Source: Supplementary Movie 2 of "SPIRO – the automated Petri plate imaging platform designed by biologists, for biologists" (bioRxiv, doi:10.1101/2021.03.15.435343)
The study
The authors built a low-cost robot that photographs up to four vertical Petri plates on a rotating stage inside a growth cabinet, and wrote image-analysis assays for seed germination and root growth of Arabidopsis thaliana.

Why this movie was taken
It shows example image data from the robot and its processing. It is an edited film with title cards; the first reads "SPIRO DATA RAW". The text cites it for raw images in day light and at night (brief green LED flash), for seed detection and for root tracking. The order of the middle sections is not known from the text. The closing section is in grey: photo of seedlings on the left, its segmentation on the right, with black skeletonized masks, a red dot at each root start coordinate and a number per seedling. No fluorescent marker is used. Plants are Col-0 ecotype; the exact genotype and medium are not stated. The assays are designed for one image every 30 min, but this movie's interval and scale are not stated.

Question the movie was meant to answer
What do the plates look like over time in the robot's images, and how do the masks compare with the photos?

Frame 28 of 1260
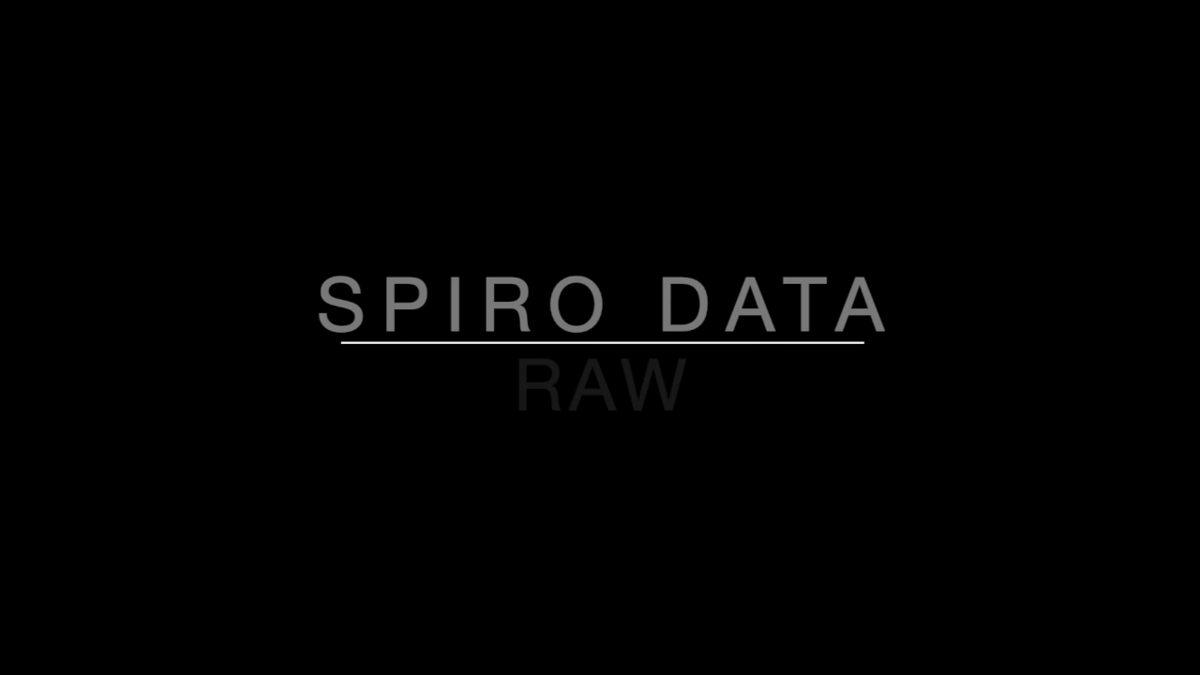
The system is the young Arabidopsis thaliana plant (Col-0), followed from seed to seedling on vertical plates. Each seed holds an embryo with a radicle, hypocotyl and two cotyledons, enclosed by a thin layer of endosperm and a dead seed coat. From other work, water uptake restarts metabolism, and gibberellin overcomes the block imposed by abscisic acid. Cells at the radicle-hypocotyl boundary then elongate while the endosperm weakens, and the radicle breaks through, which marks germination. Stored oil feeds the seedling until its cotyledons green and photosynthesise.

The root then lengthens because its tip meristem supplies cells that expand several-fold in the elongation zone just behind. Starch-filled statoliths in the columella sense gravity and redirect auxin, so on a vertical plate roots should grow down along the surface, where a camera can follow them. Light and the day-night cycle also tune growth, which is probably why night images rely on only a brief green flash, a band that plant photoreceptors sense comparatively weakly.

The experiment asks how faithfully repeated photographs, and masks made from them, capture germination and root elongation. No plant is visible yet: the opening card, "SPIRO DATA RAW", only announces unprocessed images, so the plants' starting stage remains unknown.

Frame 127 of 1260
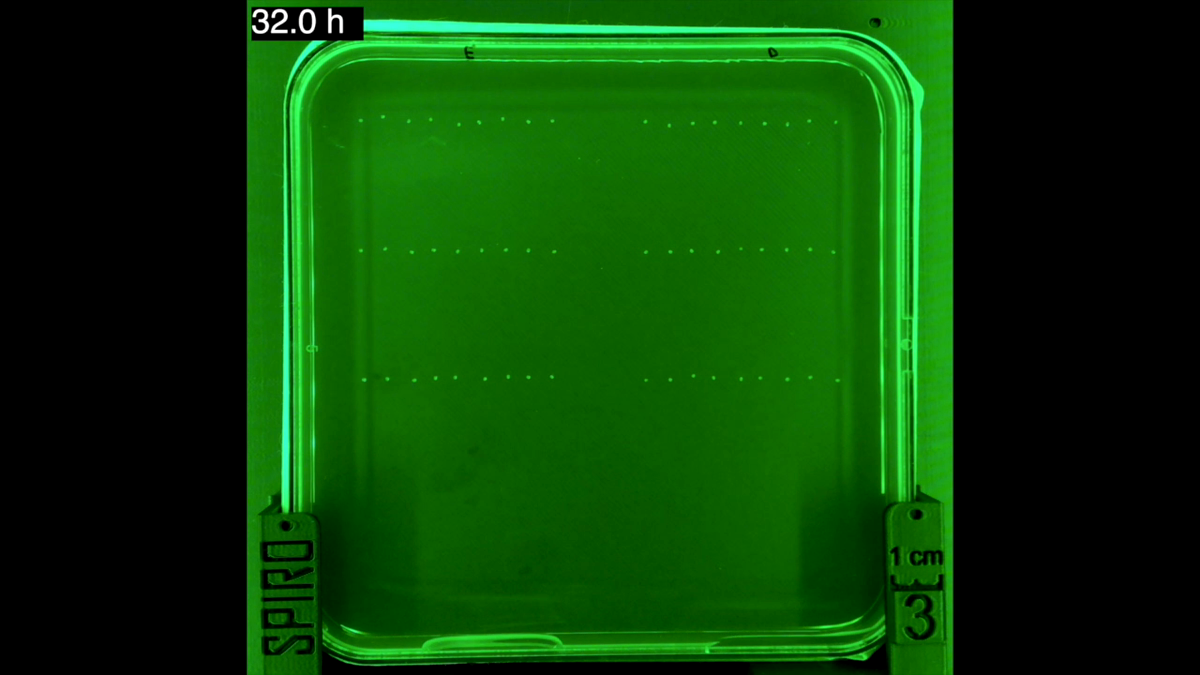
The embryos are still enclosed as ungerminated seeds, or so near the start of germination that no emerging radicle can be resolved. From 6 to 32 h on the movie's clock, the seeds in three rows of two groups stay compact dots in their original places, with no root below them and no cotyledons. This settles the starting stage left open earlier.

Outward stillness need not mean inactivity. From other work, imbibed seeds rehydrate, resume respiration, translate stored mRNAs and make new transcripts before the radicle emerges. By now the embryos are probably building growth potential while the endosperm over the radicle tip softens. Light in the daytime images at 15 and 24.5 h could support this, because phytochrome promotes gibberellin synthesis. The return to flash imaging at 32 h marks night, not greening of the plants.

The clock advances about half an hour per movie frame, fine enough to time each seed's germination if a radicle can be resolved.

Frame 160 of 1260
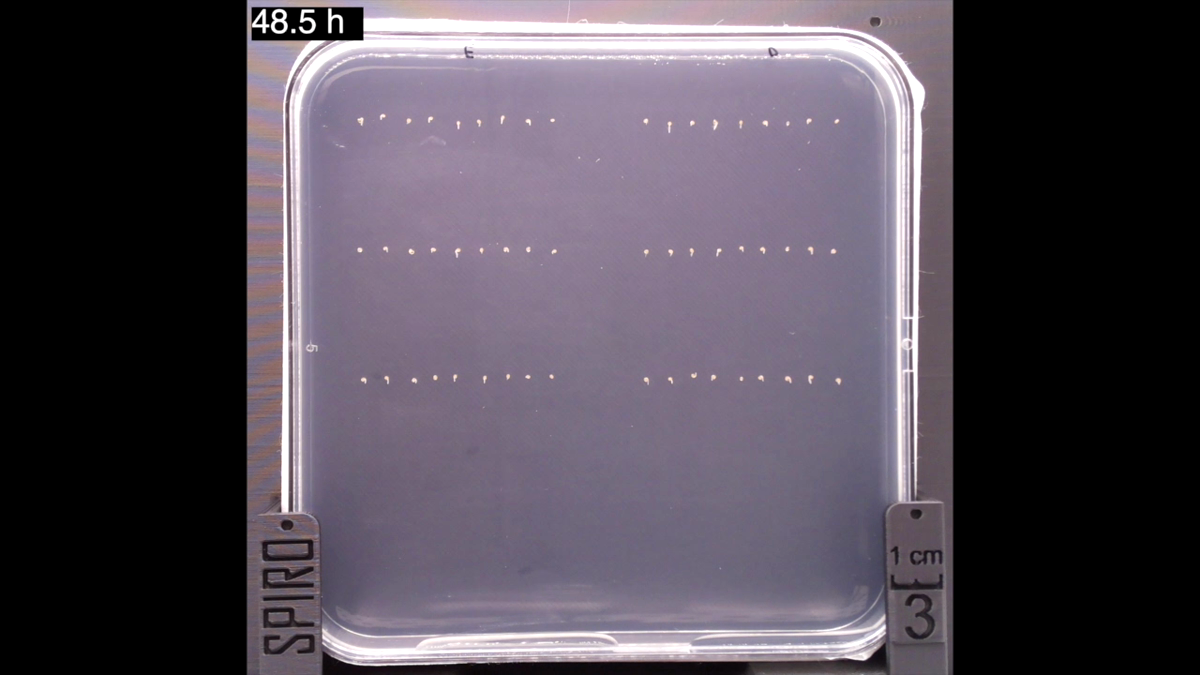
The embryos are now germinating: radicles break through the endosperm and seed coat, and the young roots begin to elongate. By 38 to 39.5 h the second seed in the right-hand upper row has a clear downward radicle, and a neighbour and the first seed of the left-hand group are starting to push one out. A few more follow by 42.5 to 45.5 h, and by 48.5 h many carry short tails or hooks while others remain compact. Those that emerged first are now the longest.

Emergence probably begins when expansion of cells at the radicle-hypocotyl boundary outpushes the weakened endosperm. In other Arabidopsis work, radicle cells divide only after germination is complete (PMC4810365). Seeds sharing a plate still differ by several hours, perhaps through differences in dormancy or in abscisic acid-gibberellin balance.

Most visible tips point or curve downward, consistent with gravity sensing soon after emergence. Seed orientation also sets the initial direction: one radicle in the lower row of the right-hand group comes out pointing up. No green cotyledons are visible, so stored oil probably still fuels growth. Emergence follows the return of daylight, but timing alone cannot show that light triggered it.

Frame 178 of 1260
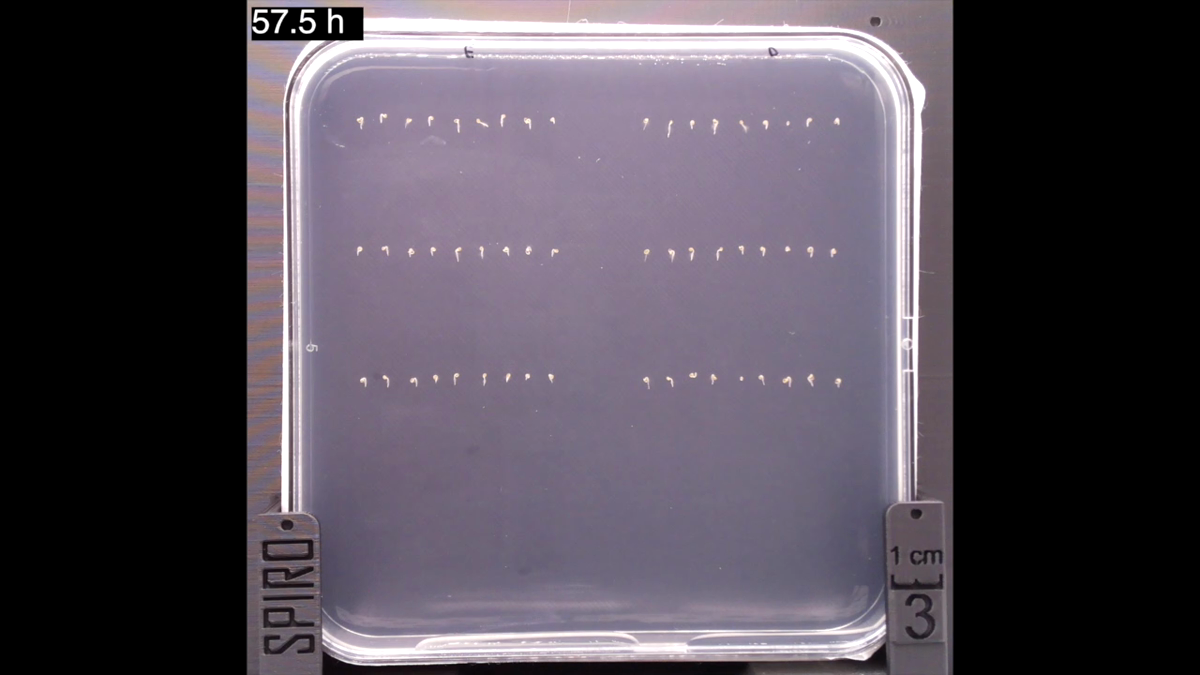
The seedlings keep elongating through the dark, as the short tails of 48.5 h lengthen through the night images and become distinct roots by 57.5 h, the longest roughly 3 mm by the scale bar. Growth therefore does not need continuous light. With cotyledons still not visibly green, stored oil probably supplies the carbon through β-oxidation and sugar synthesis, though sugar in the medium could contribute. Initial axis expansion is probably giving way to growth sustained by the root meristem and elongation zone.

Germination remains staggered: more seeds now show a radicle, but a few, including one in the lower row of the right-hand group, are still compact.

Most roots point down, several after an initial curve, which fits auxin-driven gravitropic bending. In the upper row, one seedling in each group ends up oblique although its radicle had been hanging down for hours. In the left-hand group the hooked axis swings aside within 1.5 h, between 54.5 and 56 h. A move away from vertical that fast is probably mechanical, as the axis straightens and loses its hold on the agar, rather than a failure to sense gravity. The right-hand one tilts more gradually and already has a fuzzy patch at its lower end, probably the first collet hairs.

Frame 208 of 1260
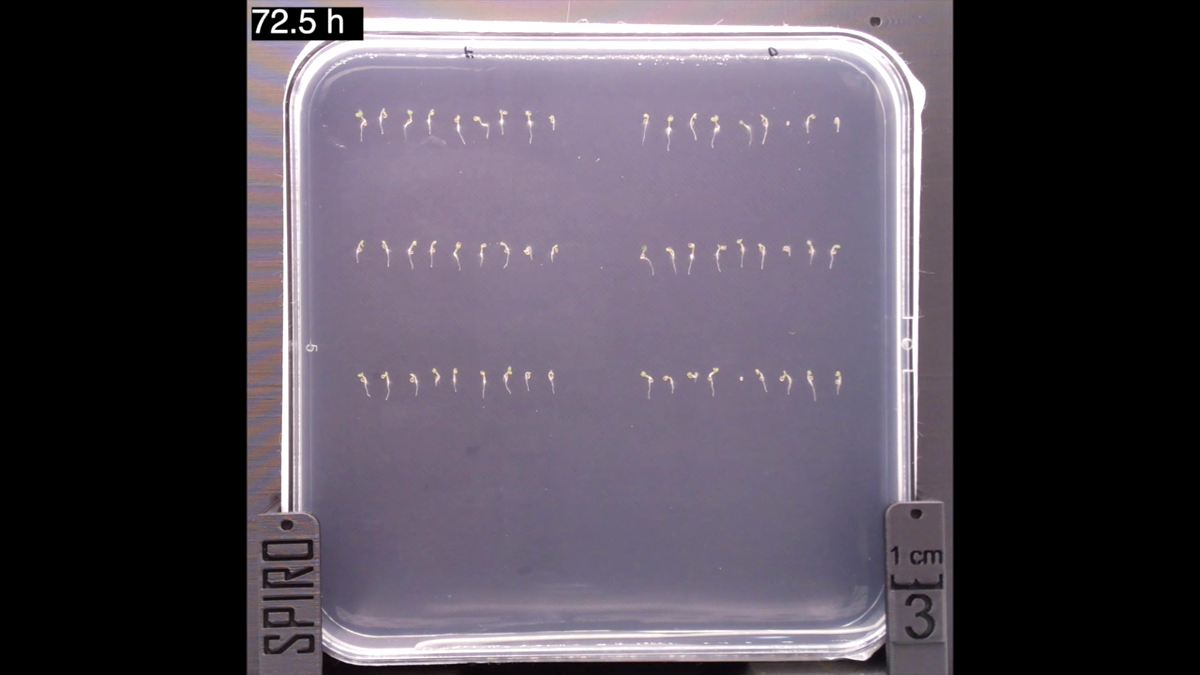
The seedlings are shifting from germination to establishment: roots continue to grow while shoots emerge and begin to green. Over these 15 h of daytime images, the largest plants roughly double in overall length, to about 6–7 mm, and many now have yellow-green tops. Light is probably converting protochlorophyllide to chlorophyll and driving plastids to become chloroplasts, easing dependence on stored oil.

Pale fuzzy patches partway along the axis, already faint on some early germinators at 57.5 h, become obvious on several by about 62 to 65 h. These are probably hairs at the collet, the root-hypocotyl junction, which help stabilise Arabidopsis seedlings before the root system develops (PMC6382343).

Most roots extend downward while several shoots rise. The two oblique seedlings in the upper row now bend down behind their tips, within a few hours of being tipped aside, while the older part of each axis stays slanted: a clear gravitropic correction after a mechanical displacement. In the right-hand lower row, the seedling whose radicle emerged upward also sends a thin root downward by about 69.5 h. Development remains uneven: in the right-hand group, one seed in the upper row and one in the lower row stay compact, so they may be dormant, nonviable or simply late.

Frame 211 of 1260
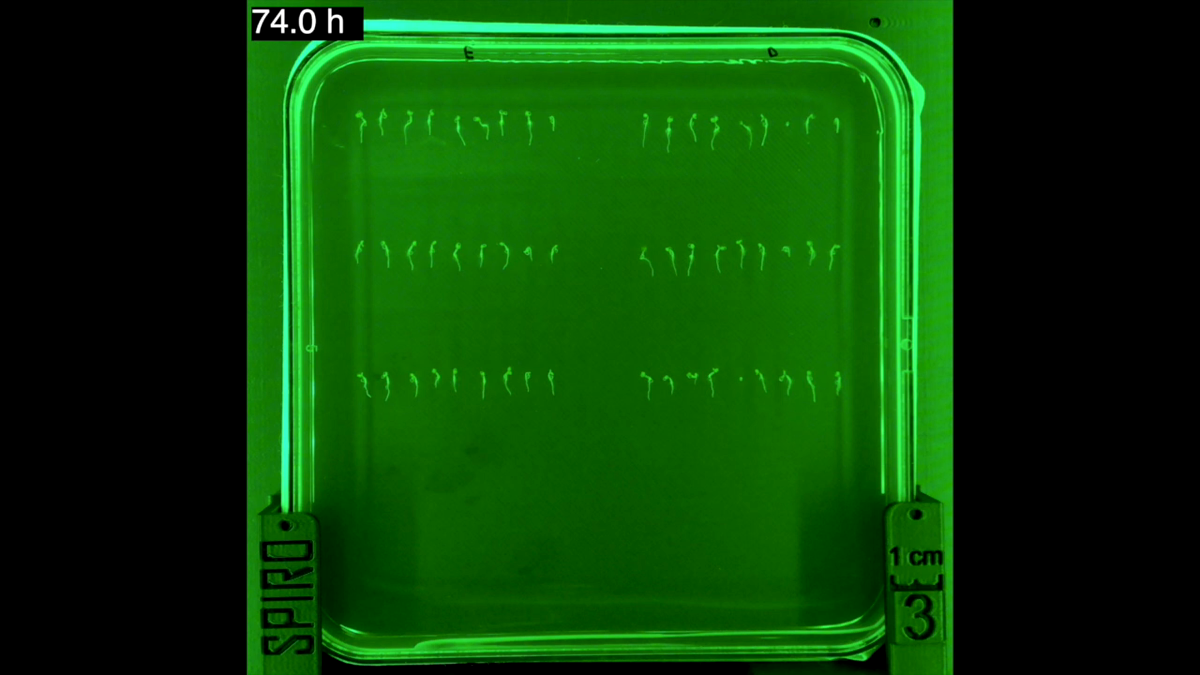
The seedlings have just passed from day into night and change little in these 1.5 h. Several longer root tips in the right-hand group sit slightly lower, by a few tenths of a millimetre at most, which fits continued elongation but is close to the limit of what can be resolved. No root visibly changes course, and the two compact seeds remain ungerminated.

The transition matters more for metabolism than for form. In Arabidopsis, as in other flowering plants, darkness stops the light-dependent reduction of protochlorophyllide, so greening should pause, although the flash images cannot show cotyledon colour. Photosynthesis also stops, so overnight growth probably draws on remaining seed oil, any starch stored during the day and perhaps sugar in the medium. Without light, phytochrome activity declines and PIF transcription factors can build up, which may favour hypocotyl elongation later in the night. No such response is visible yet.

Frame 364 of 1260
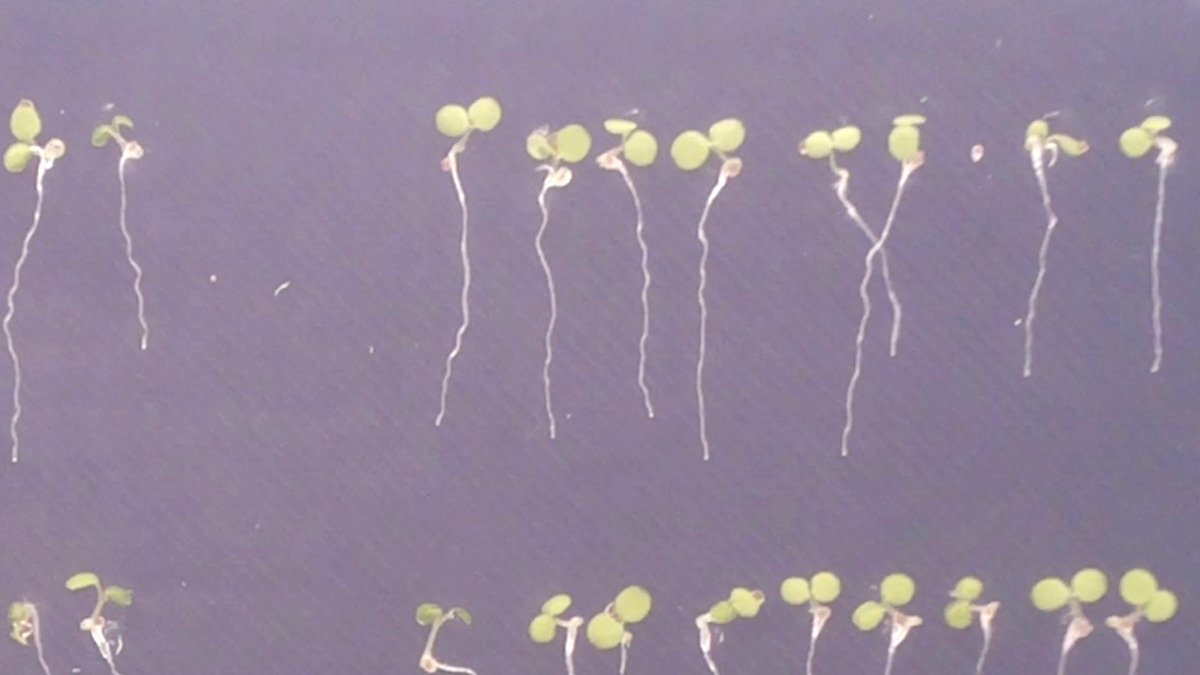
The seedlings have become established, light-adapted plants. Cotyledons have opened into broad green blades on most of them, while hypocotyls stay short. In light, active phytochromes and cryptochromes curb COP1 and PIFs, favouring this form, so the nights have not caused the marked hypocotyl elongation I considered earlier. Cotyledons grow mainly by cell expansion, and their photosynthesis probably now supplies much of the sugar that roots need.

Judged against row spacing, because the view magnifies, the longest roots have reached about 1.5 cm, growing through several light-dark cycles. The meristem and elongation zone are probably sustaining this growth. No lateral roots or true leaves are evident.

Roots run downward with gentle waves, perhaps from gravitropism interacting with touch on agar. The oblique seedling in the right-hand upper row also turned down, but its root crosses its neighbour's, which could confuse masks. The compact seed beside them remains ungerminated, so it is probably dormant or nonviable.

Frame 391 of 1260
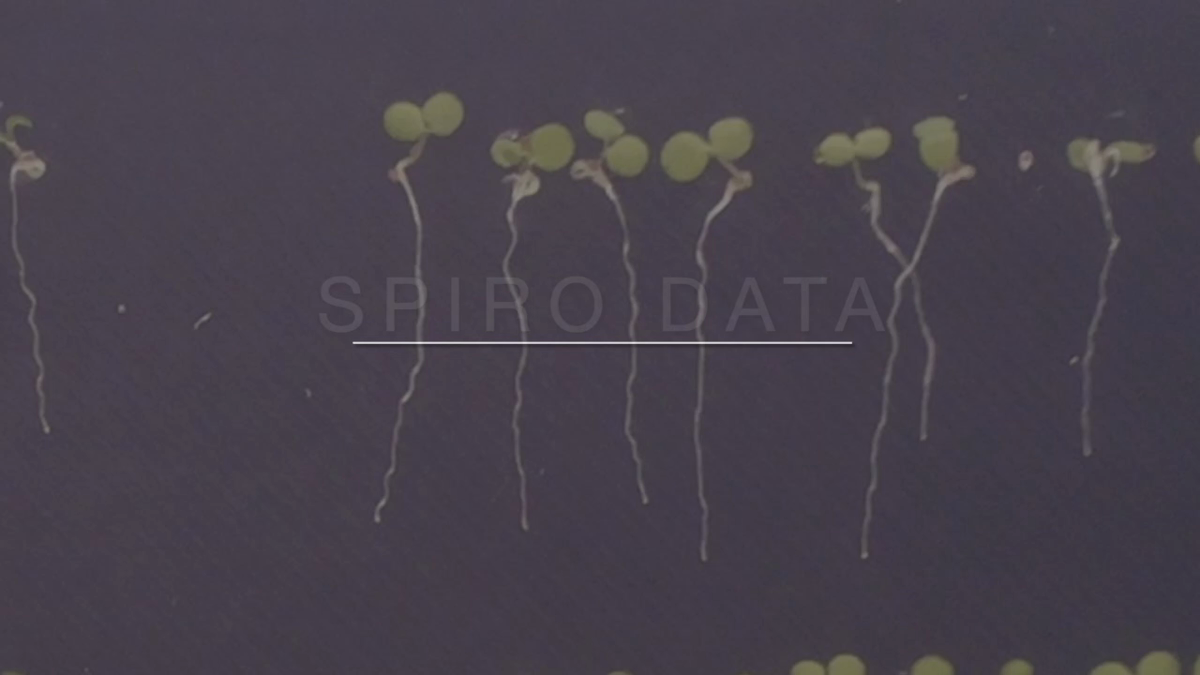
The roots are still lengthening by adding tissue at their tips while the older parts stay fixed. After allowing for the magnifying view, long and short roots in the upper row have each gained a similar amount, about a tenth of the longest roots' length (probably 1–2 mm). The day-night rhythm, 72 movie frames per cycle since the last dawns, makes this about 9 h of growth. In the root with a sharp kink, the distance from kink to a speck on the agar stays constant while its tip moves steadily beyond the speck.

Similar gains suggest that current growth depends on each tip's meristem and elongation zone, so length differences mostly record earlier history, including germination time. Mature cells no longer expand, preserving old bends and the crossing.

Most cotyledon blades enlarge modestly, by roughly a tenth in visible area, probably through cell expansion. Late in the interval, blades that had been edge-on, as in the third and sixth seedlings of the right-hand row, turn more broadly toward the camera. This is probably a daily movement driven by unequal petiole growth under light and clock control. The dimming is a title fade, not nightfall. The compact seed remains ungerminated.

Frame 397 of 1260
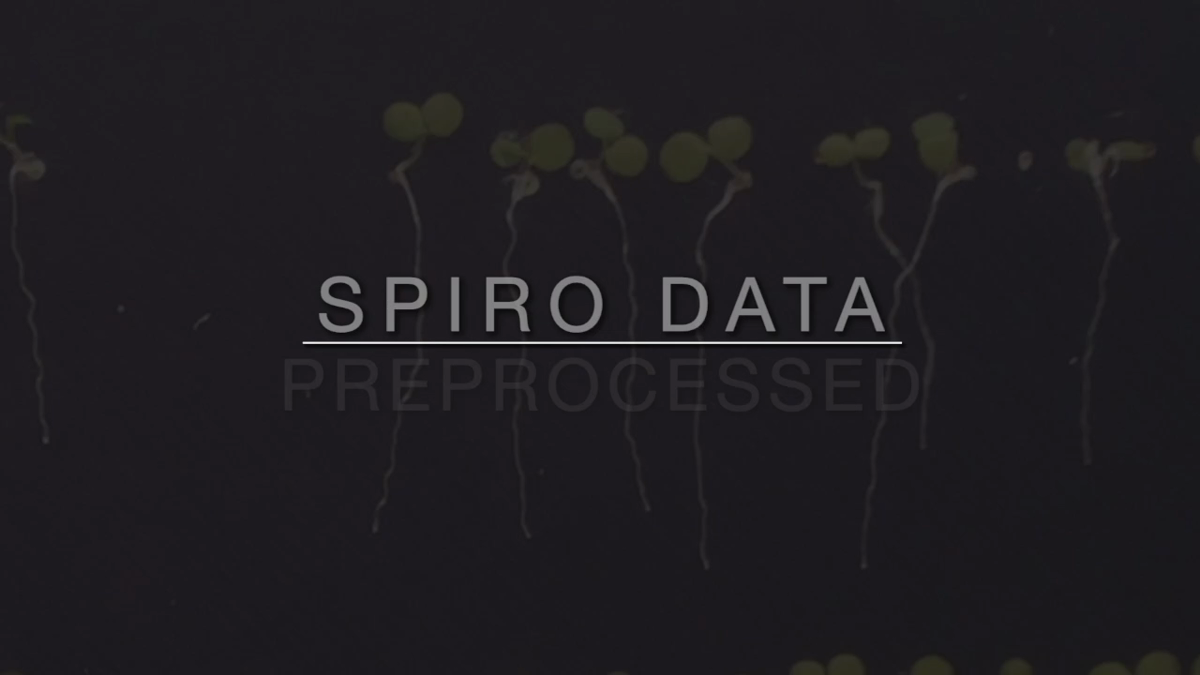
The roots keep growing through the title fade, at much the same pace as in the last interval. The tips in the upper row advance by a similar small amount, about 2% of the longest roots' length (probably 0.4 mm), while seeds, mature roots and specks on the agar hold their places, so drift of the plate cannot account for it. The last two dawns are 72 movie frames apart, so these six frames cover about 2 h and the roots are growing at roughly 0.2 mm per hour, plausible for young Arabidopsis roots.

Such a shared, steady advance suggests that each elongation zone is expanding new cells about as fast as its meristem supplies them. The root crossing and the sharp kink stay fixed, again placing growth near the tips. The daily cotyledon movement also goes on: the upper blades of the third and sixth seedlings keep tilting toward the camera, while blades already facing it hardly change. The compact seed remains ungerminated.

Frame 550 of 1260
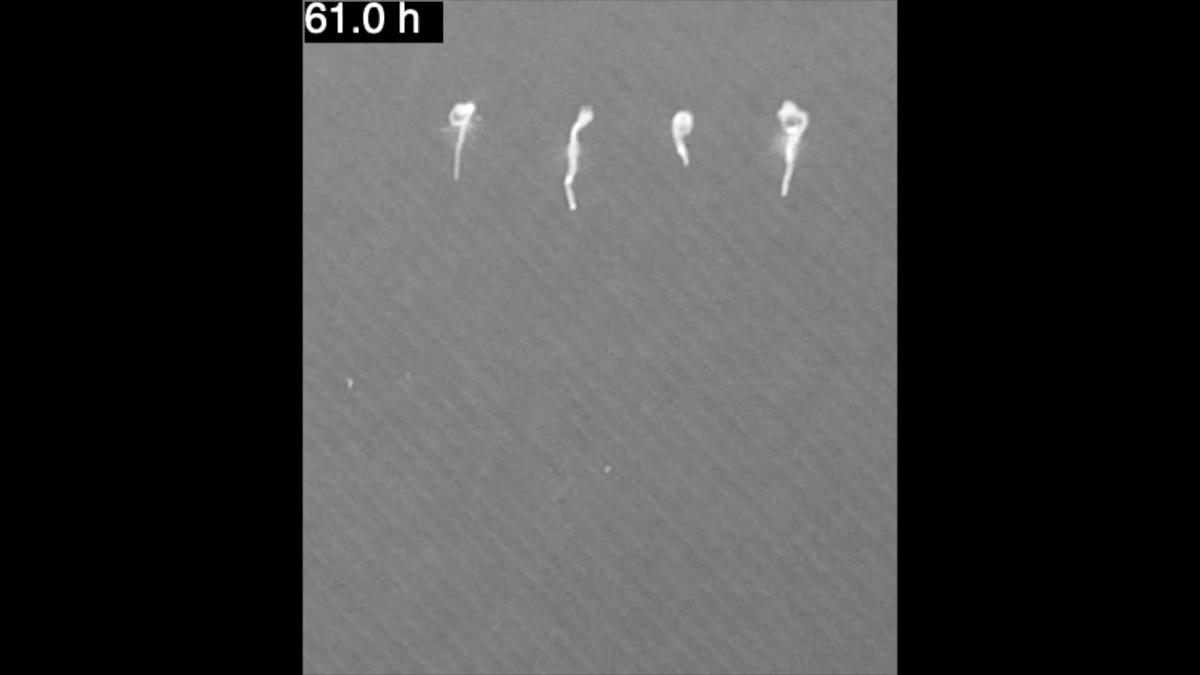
The movie returns to an earlier stage, following four seeds through germination into early root growth. Their spacing matches the first four seeds of the right-hand upper row, so these are the same plants seen again. The embryos stay enclosed from 9 to 35 h. The second shows a radicle at 37 to 39 h, the fourth at 39 to 41 h, the first at about 45 h and the third at 47 to 49 h. This again shows staggered release from the seed coat, here over about 10 h, probably reflecting differences in embryo growth potential and endosperm weakening.

By 61 h the second seedling is longest, about five seed lengths, and the third shortest. The three earlier germinators have a fuzzy collar, probably collet hairs, clear on the fourth by 49 h and on the first and second some hours later. The third has none, although it emerged only a few hours after the first, and the fourth formed its collar before the earlier-germinating second. Hair formation therefore does not simply follow time since emergence; axis growth or contact with moist agar may also matter. Looped upper axes in the first and fourth probably show bending hypocotyls.

The clock advances 2 h every three movie frames, and the second, third and fourth roots keep lengthening through the night images at 49 to 55 h.

